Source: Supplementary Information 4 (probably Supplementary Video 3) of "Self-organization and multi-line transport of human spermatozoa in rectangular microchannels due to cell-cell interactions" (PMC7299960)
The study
The authors let motile human spermatozoa from healthy donors enter a PDMS microfluidic device in which 5 mm long rectangular microchannels (60 µm wide, 100 µm high) connect two chambers. Inlets and outlets are sealed, so there is no imposed fluid flow. They track cells at different cell concentrations to study how cell-cell interactions affect swimming in confinement.

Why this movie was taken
It shows the raw observations used for tracking. Inverted brightfield, 20×/0.75 objective, no fluorescent marker. The view is the middle of the channels' length, with four parallel channels running horizontally. Focus is slightly above the bottom wall: cells on that wall appear as dark spots, cells above the focal plane as bright spots. Recording is at 50 frames per second; the printed clock runs from 0.00 to 3.98 s. Scale bar 100 µm. The cell concentration in this particular movie is not stated.

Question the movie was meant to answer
How are the swimming cells distributed across the width of each channel, and in which directions do they move?

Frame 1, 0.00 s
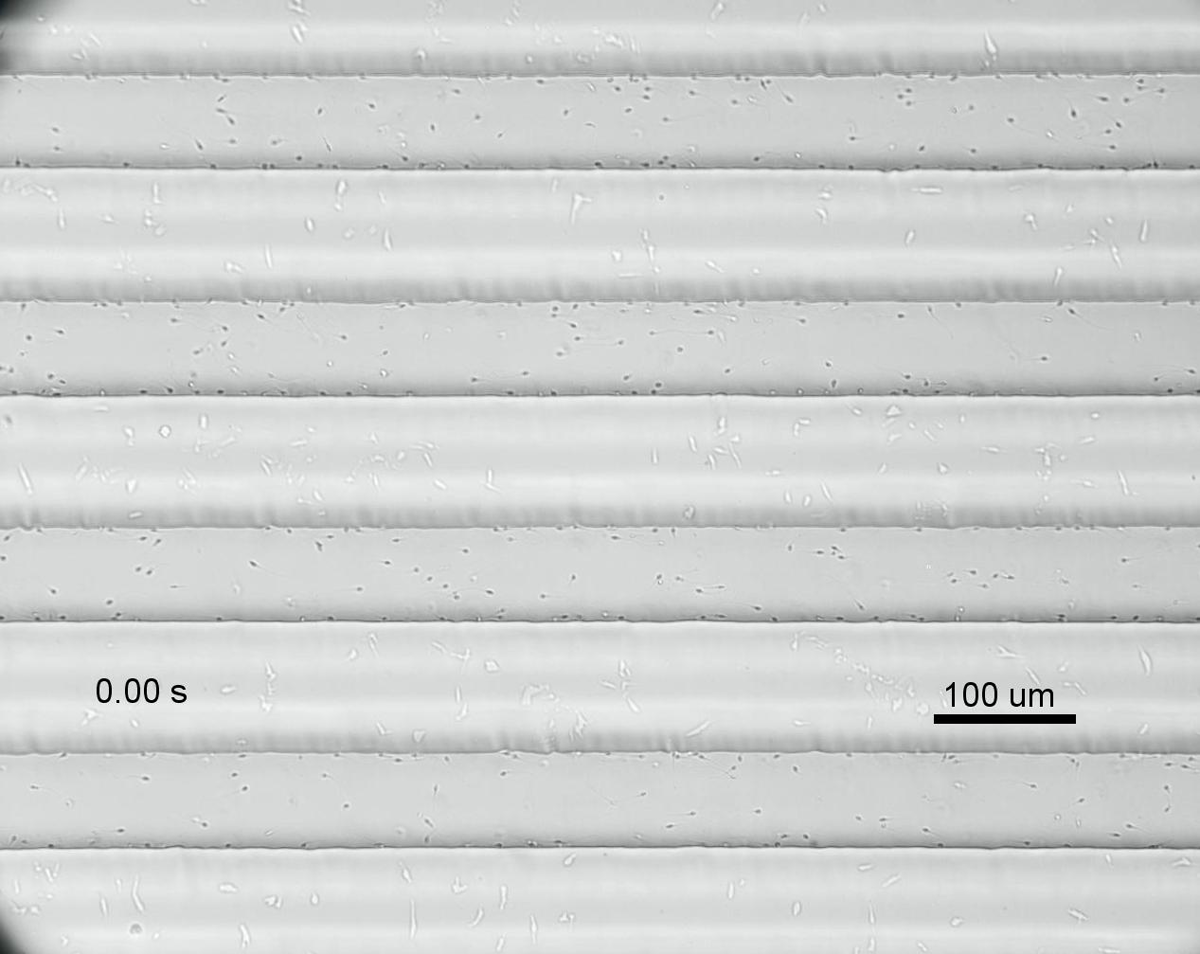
Human spermatozoa are swimming inside four sealed microchannels, the narrower bands about 60 µm wide; the wider bands between them are PDMS, and the bright shapes there are probably not swimming cells. Each sperm is a head a few micrometres long pushed by a flagellum of roughly 50 µm. Dynein motors, fuelled by ATP, slide the axoneme's microtubules and send bending waves from neck to tip. In other work, human sperm typically swim at tens of micrometres per second, and they accumulate at surfaces because of hydrodynamic attraction and steric contact between the beating tail and the wall. Where floor and side wall meet, that tendency makes a corner a natural track. With no imposed flow, sustained travel should come from the cells' own beating, so the experiment can ask how walls and neighbours shape position and heading.

The population is already unevenly spread across each channel: many dark heads, lying on or near the floor, line both side walls, while others are scattered across the interior. A few bright spots within the channels are probably cells higher up. Some interior cells show a faint tail, and their heads point in different directions, but one frame cannot establish travel direction or which cells are motile.

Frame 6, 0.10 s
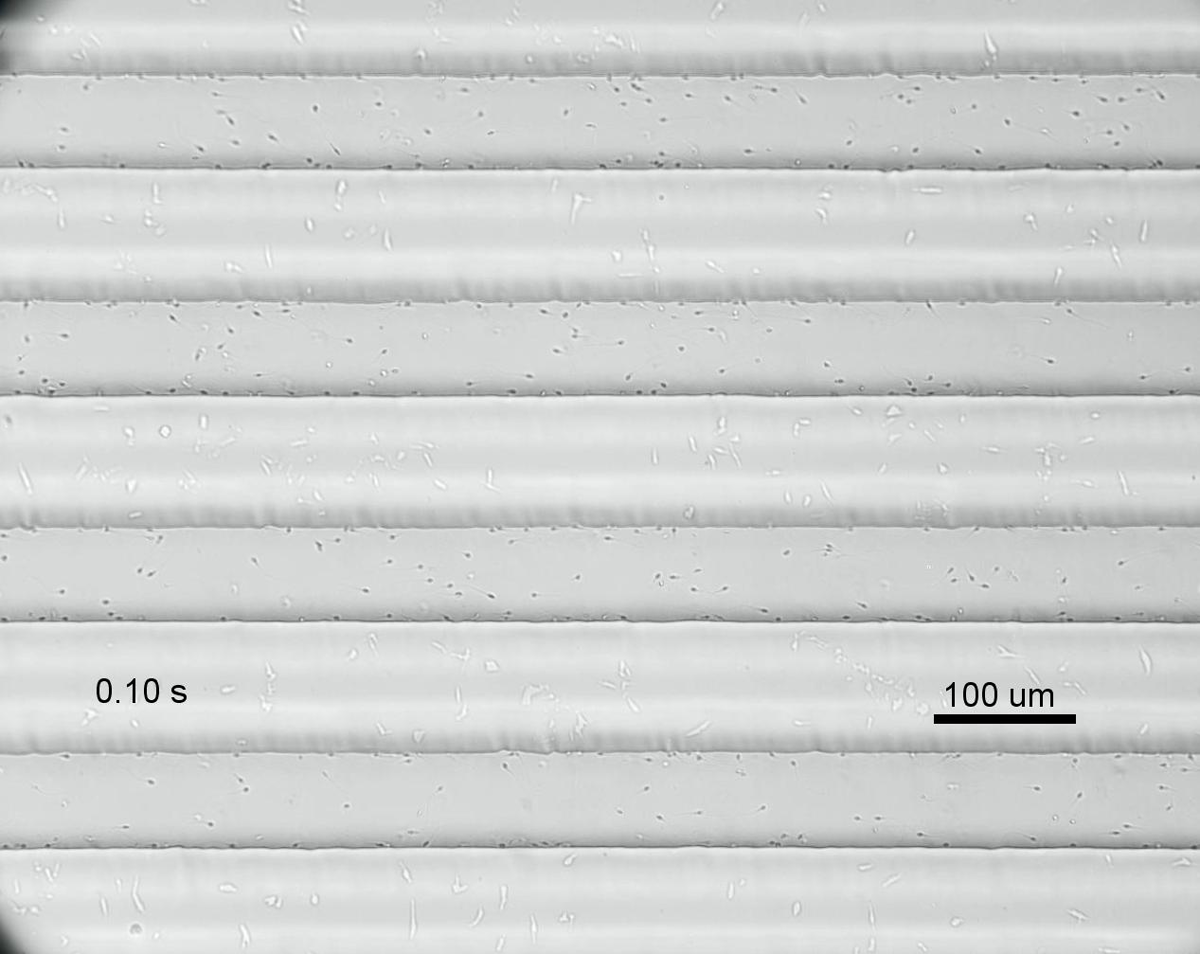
The sperm are swimming under their own power, in both directions along the channels. Over 0.10 s, heads near the same side wall advance roughly 2-5 µm in opposite directions, equivalent to about 20-50 µm/s. One interior cell instead moves obliquely, partly across its channel. Bulk flow would carry neighbouring cells the same way, so these opposing paths point to propulsion by each cell's flagellum. In other work human flagella beat at about 10-20 Hz (PMC4448824), so this interval covers only one or two strokes, and head wobble may make these short-term speeds inaccurate.

The two directions are not equally used along the walls. About three quarters of the moving wall cells swim with the wall on their right as displayed, so each channel carries a majority stream one way along one wall and the opposite way along the other; the interior is more evenly mixed. Opposite streams again exclude simple flow. They point to a handed interaction between a chiral, rolling swimmer and the floor-wall corner, though this view cannot show rolling. Two close neighbours beside one wall pass each other in opposite directions without stopping or turning. The distribution across the channels has not visibly changed, as expected over so short a time.

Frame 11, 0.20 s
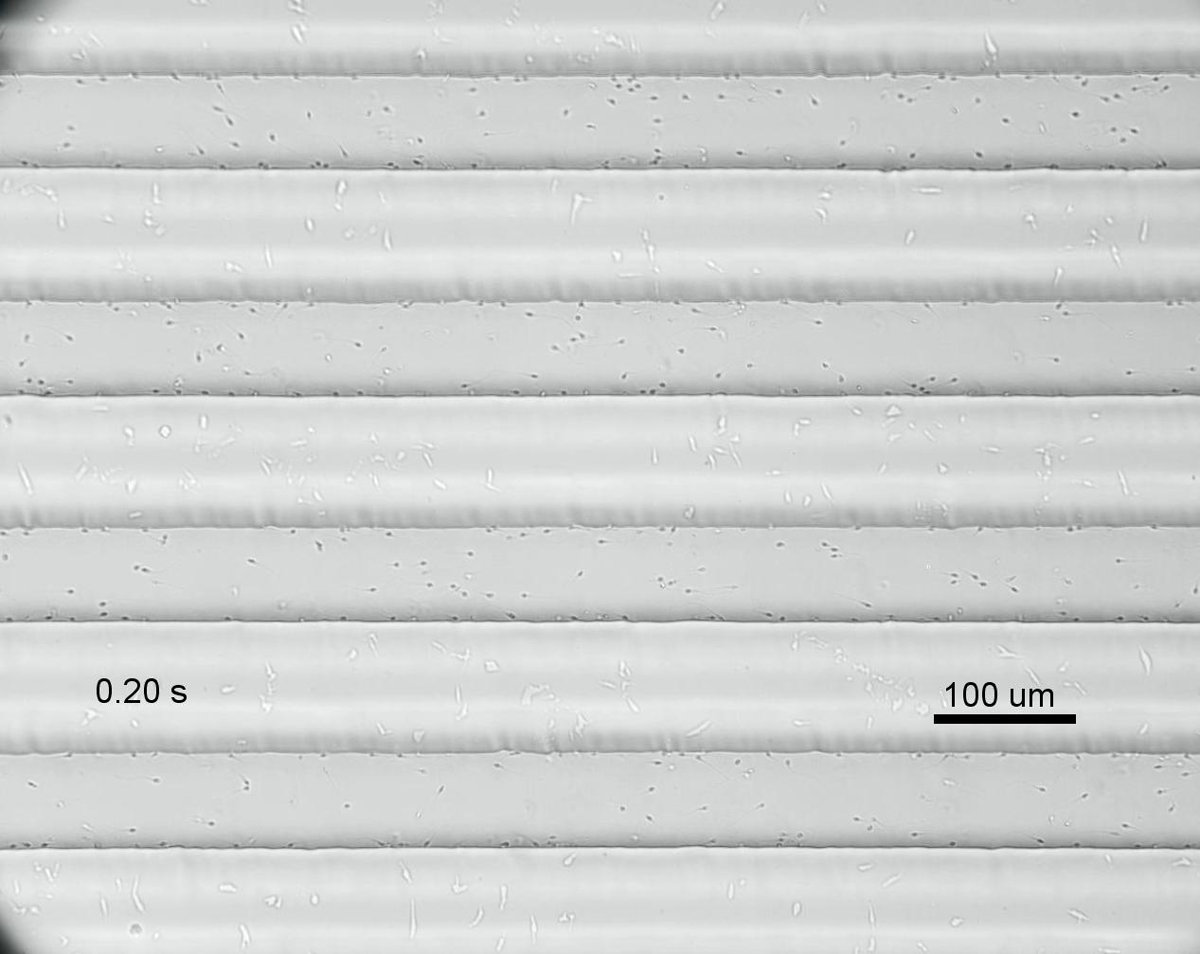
The sperm keep travelling along the side walls in both directions, each powered by its own flagellum. Beside one wall, three heads advance the same way by about 4-5 µm (roughly 40-50 µm/s) while staying within a few micrometres of it. The two trailing cells hold a spacing of about 16 µm. Matched speeds explain this, and so short a run cannot show that they are coordinating.

A fourth sperm, slightly farther from that wall, swims the opposite way at similar speed. It draws away from the nearest of the three, their gap growing from about 6 to 14 µm, and neither visibly turns. Probably the cells' small sideways offset, and perhaps a height difference this view cannot resolve, gave them room to pass. Across the PDMS, in the next channel, two wall-associated cells approach each other but remain about 45 µm apart, so no encounter has occurred.

The cross-channel distribution has not visibly changed. One or two beats move each cell by about a head length, too little to redistribute the population.

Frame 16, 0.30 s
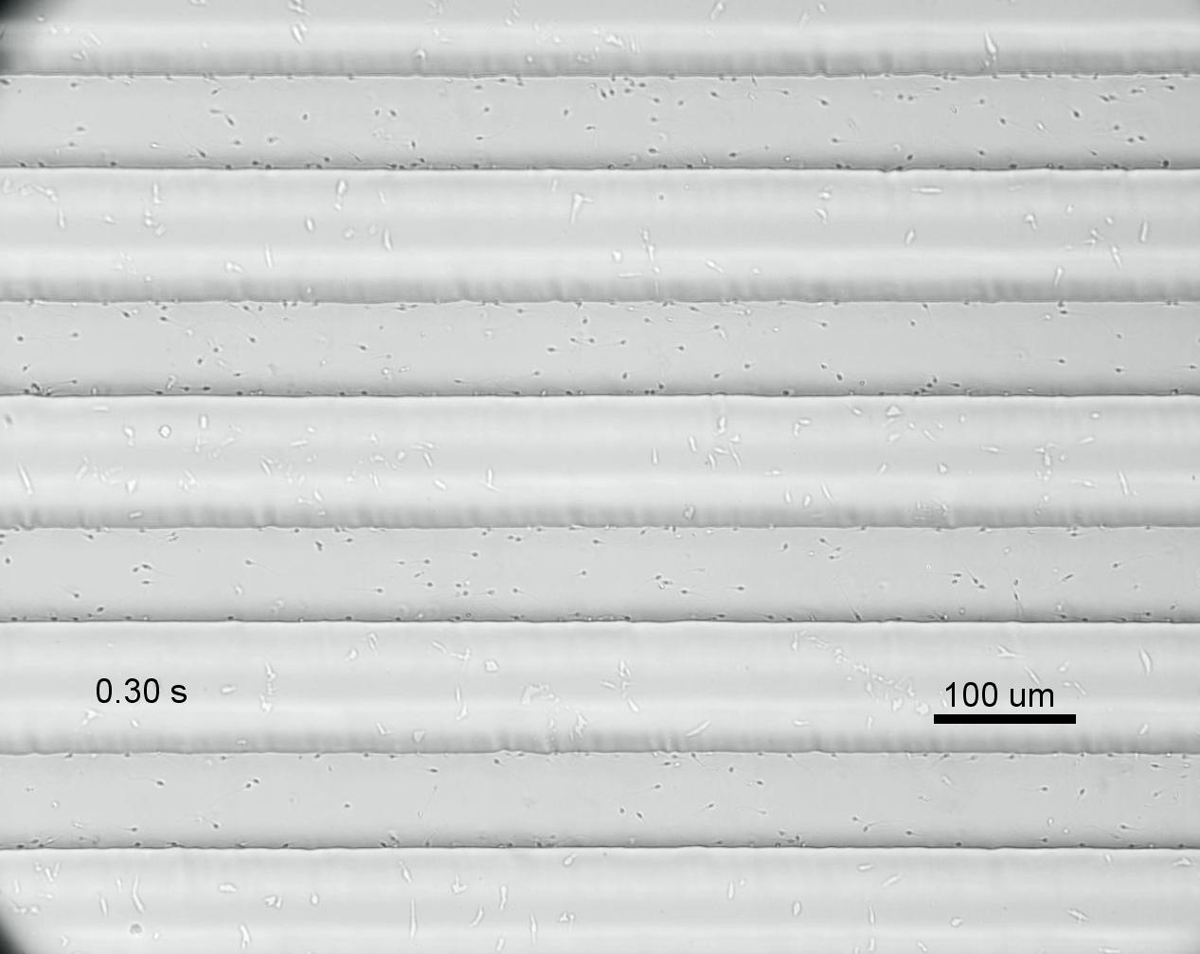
The side wall keeps guiding sperm already beside it, and another cell is now swimming in toward it. In the interior, one sperm's head closes from about 12 to 8 µm from the wall, its long axis tilted along its path. Oblique approaches like this would feed the wall population, although the cell has not yet arrived or turned.

The three wall-following sperm keep their heading and spacing but advance only about 3-4 µm, or 25-40 µm/s. That is slower than in the last interval, a difference that head wobble between beats could explain. The oncoming sperm covers about 10 µm, two to three times as far, and now lies about 10 µm ahead of the middle cell and 3-4 µm from the wall. Its path can be followed in small steps, so it is a genuinely fast swimmer, near 100 µm/s over this short run, and it is about to meet slower traffic on the same stretch of wall.

In the next channel, one wall cell advances about 4 µm while the cell facing it barely shifts, leaving them about 41 µm apart. The overall distribution is unchanged.

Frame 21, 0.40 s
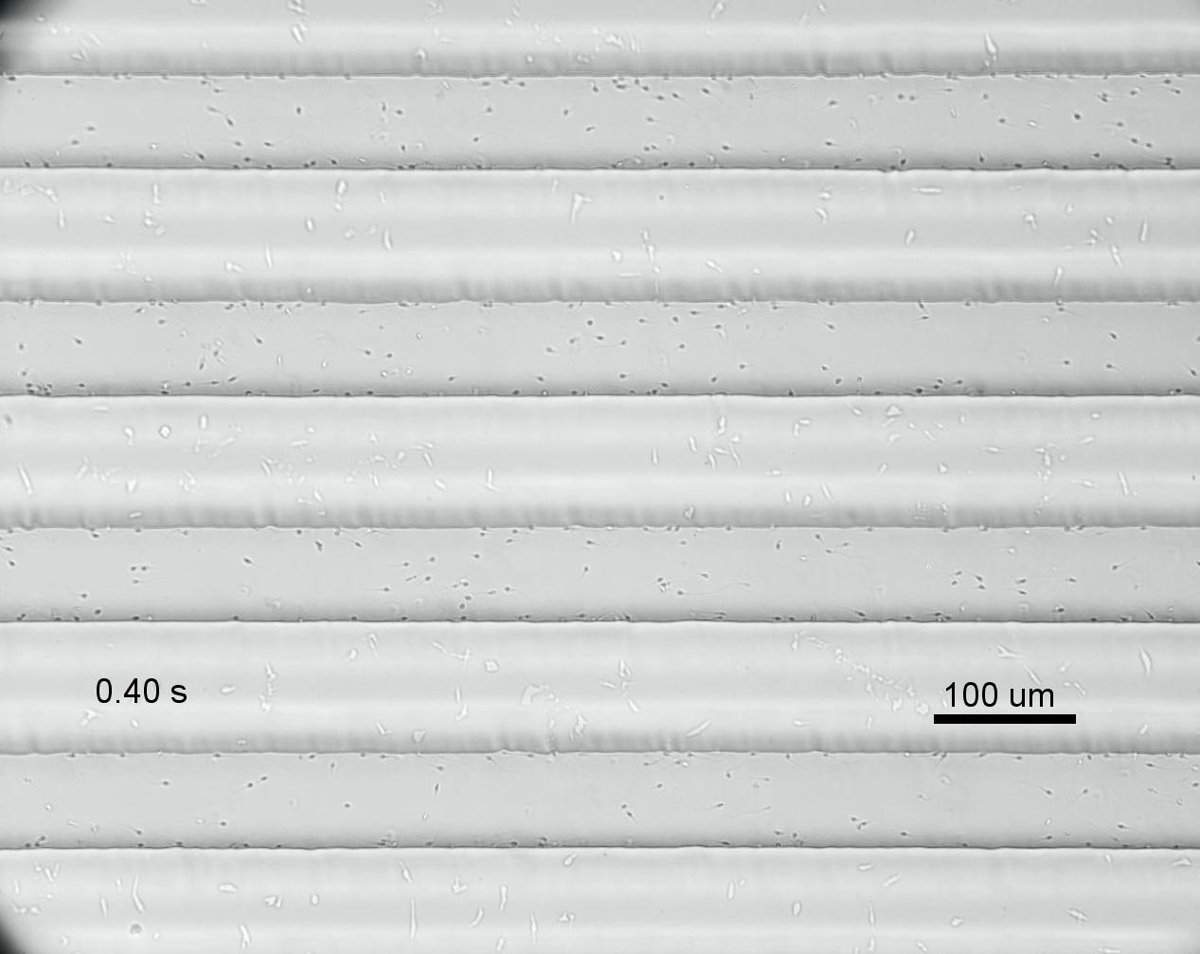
Opposing sperm share one wall by stepping aside: the fast oncoming cell meets the middle wall-follower and passes on its interior side. As they draw level its head swings from about 3-4 to 9 µm from the wall and turns pale, while the wall-follower stays in the corner. The fast cell keeps its heading at about 85 µm/s. The paling could mean it rose off the floor, but a rolling human sperm head also switches between dark and bright when inclined (PMC10729817), so height is only probable. Whether heads or tails touched is not resolved.

The three wall-following cells hold their heading, but the leader advances about 5 µm, the rear cell 2-3 µm and the middle cell less than 2 µm. The rear gap shrinks from about 15 to 13 µm and the front gap widens from about 37 to 41 µm, so over this time their speeds vary independently. The middle cell's slow step coincides with the encounter, although head yaw or brief drag against the wall could equally explain it.

The obliquely swimming interior sperm keeps closing on the wall, to about 6 µm, still without turning parallel. In the next channel the facing cells advance roughly 2-3 µm each, narrowing their gap to about 35 µm. The overall cross-channel distribution is unchanged.

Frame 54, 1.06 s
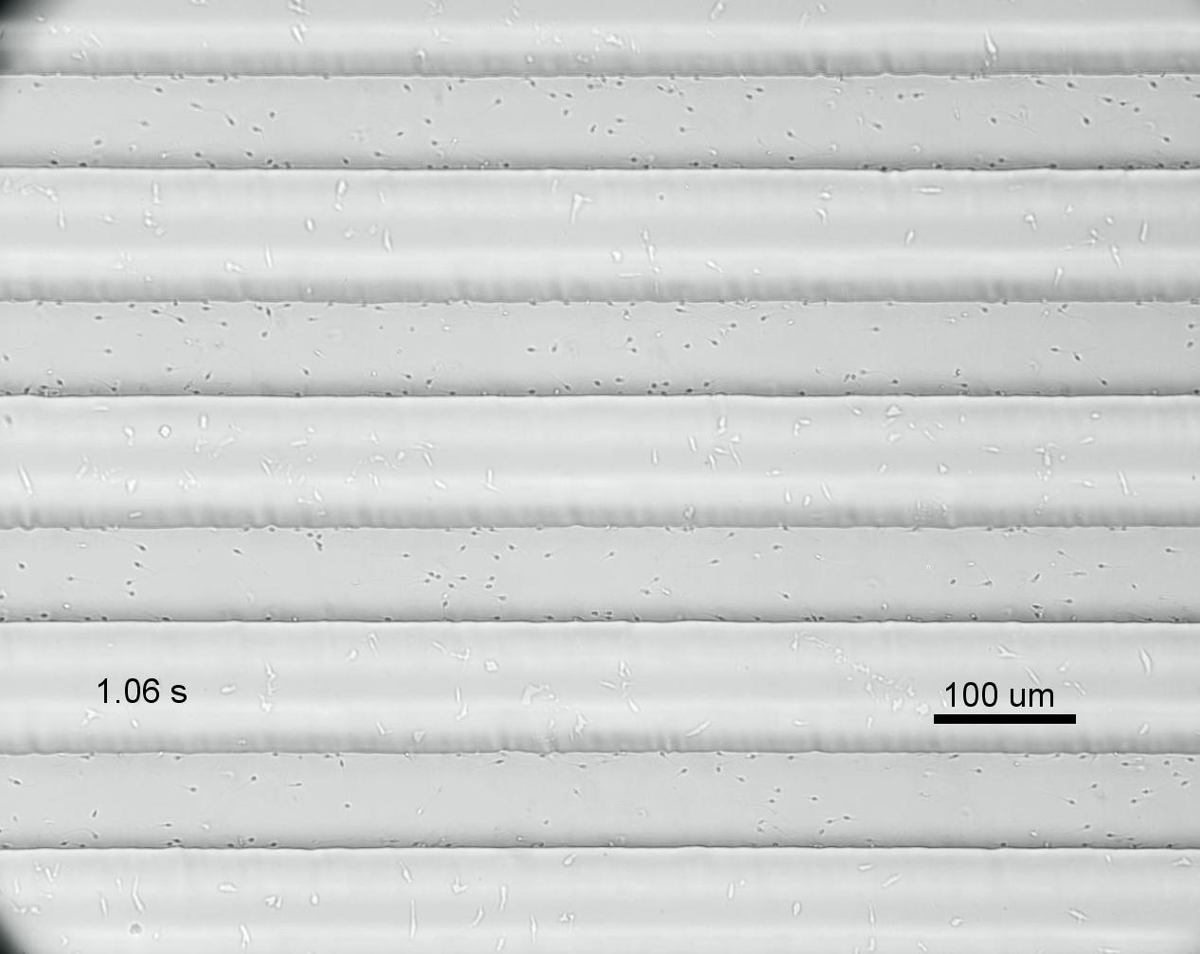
The side wall guides sperm over tens of micrometres, and their average speed steadies once many flagellar strokes are included. The three wall-following cells keep their order and heading, each advancing about 19-21 µm in 0.66 s (roughly 30 µm/s), so the middle cell's near-stop was brief. Their gaps, about 12 and 44 µm, have barely changed; similar independent speeds suffice.

Nearness to a wall does not ensure capture. The obliquely approaching sperm comes no closer than about 6 µm, swings roughly parallel to the wall, then drifts to about 12 µm from it while its head turns pale, perhaps rising. In the next channel the facing pair has met: the heads lie about 5 µm apart, and the one with the wall on its left has slowed and moved from about 2-3 to 5 µm off the wall, while the other still hugs it. Steric or hydrodynamic repulsion between them would fit, but contact is not resolved.

Elsewhere, two slow interior cells drift about 15 µm toward a side wall, supporting oblique recruitment. Wall traffic remains biased, with nearly three quarters of moving wall cells keeping the wall on their right as displayed. Both walls remain populated and the interior stays occupied, with no clear net shift.

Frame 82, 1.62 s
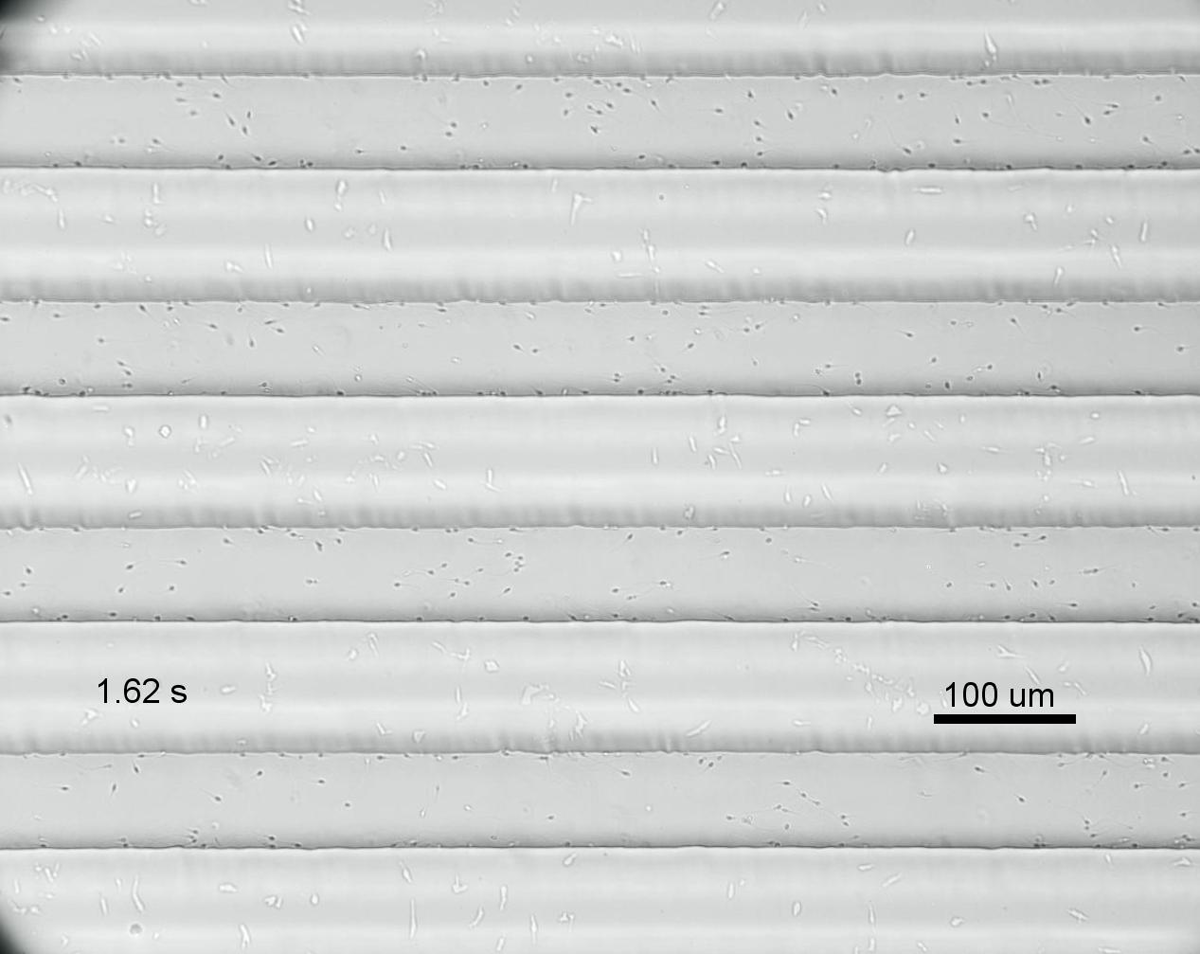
Encounters between opposing wall swimmers are sending some of them into the interior. The facing pair passes without either reversing, but the cell with the wall on its left ends about 9 µm off it, while the other carries on in the corner. Farther along that wall, a second cell with the wall on its left turns inward as an oncoming wall-hugger comes within about 7 µm. Its head moves from about 4 to 9-10 µm off the wall, with its tail trailing toward the wall, so this is a departure seen happening. The timing suggests that the neighbour deflected it, but a spontaneous turn cannot be excluded.

Across the PDMS, the familiar leader advances about 18 µm (32 µm/s). The rear cell covers a similar distance while wobbling between about 2 and 6 µm from the wall. The middle cell advances about 22 µm and its head turns pale, probably as it climbs the side wall off the floor. They pass different fates along one corner, each at its own speed.

In one channel interior, four heads that lay within about 10 µm along the channel now spread over about 43 µm. Two have advanced at about 50 µm/s, while two drift the opposite way at about 11 µm/s. Shared flow or coordinated swimming should have kept them together. The overall distribution shows no clear net shift.

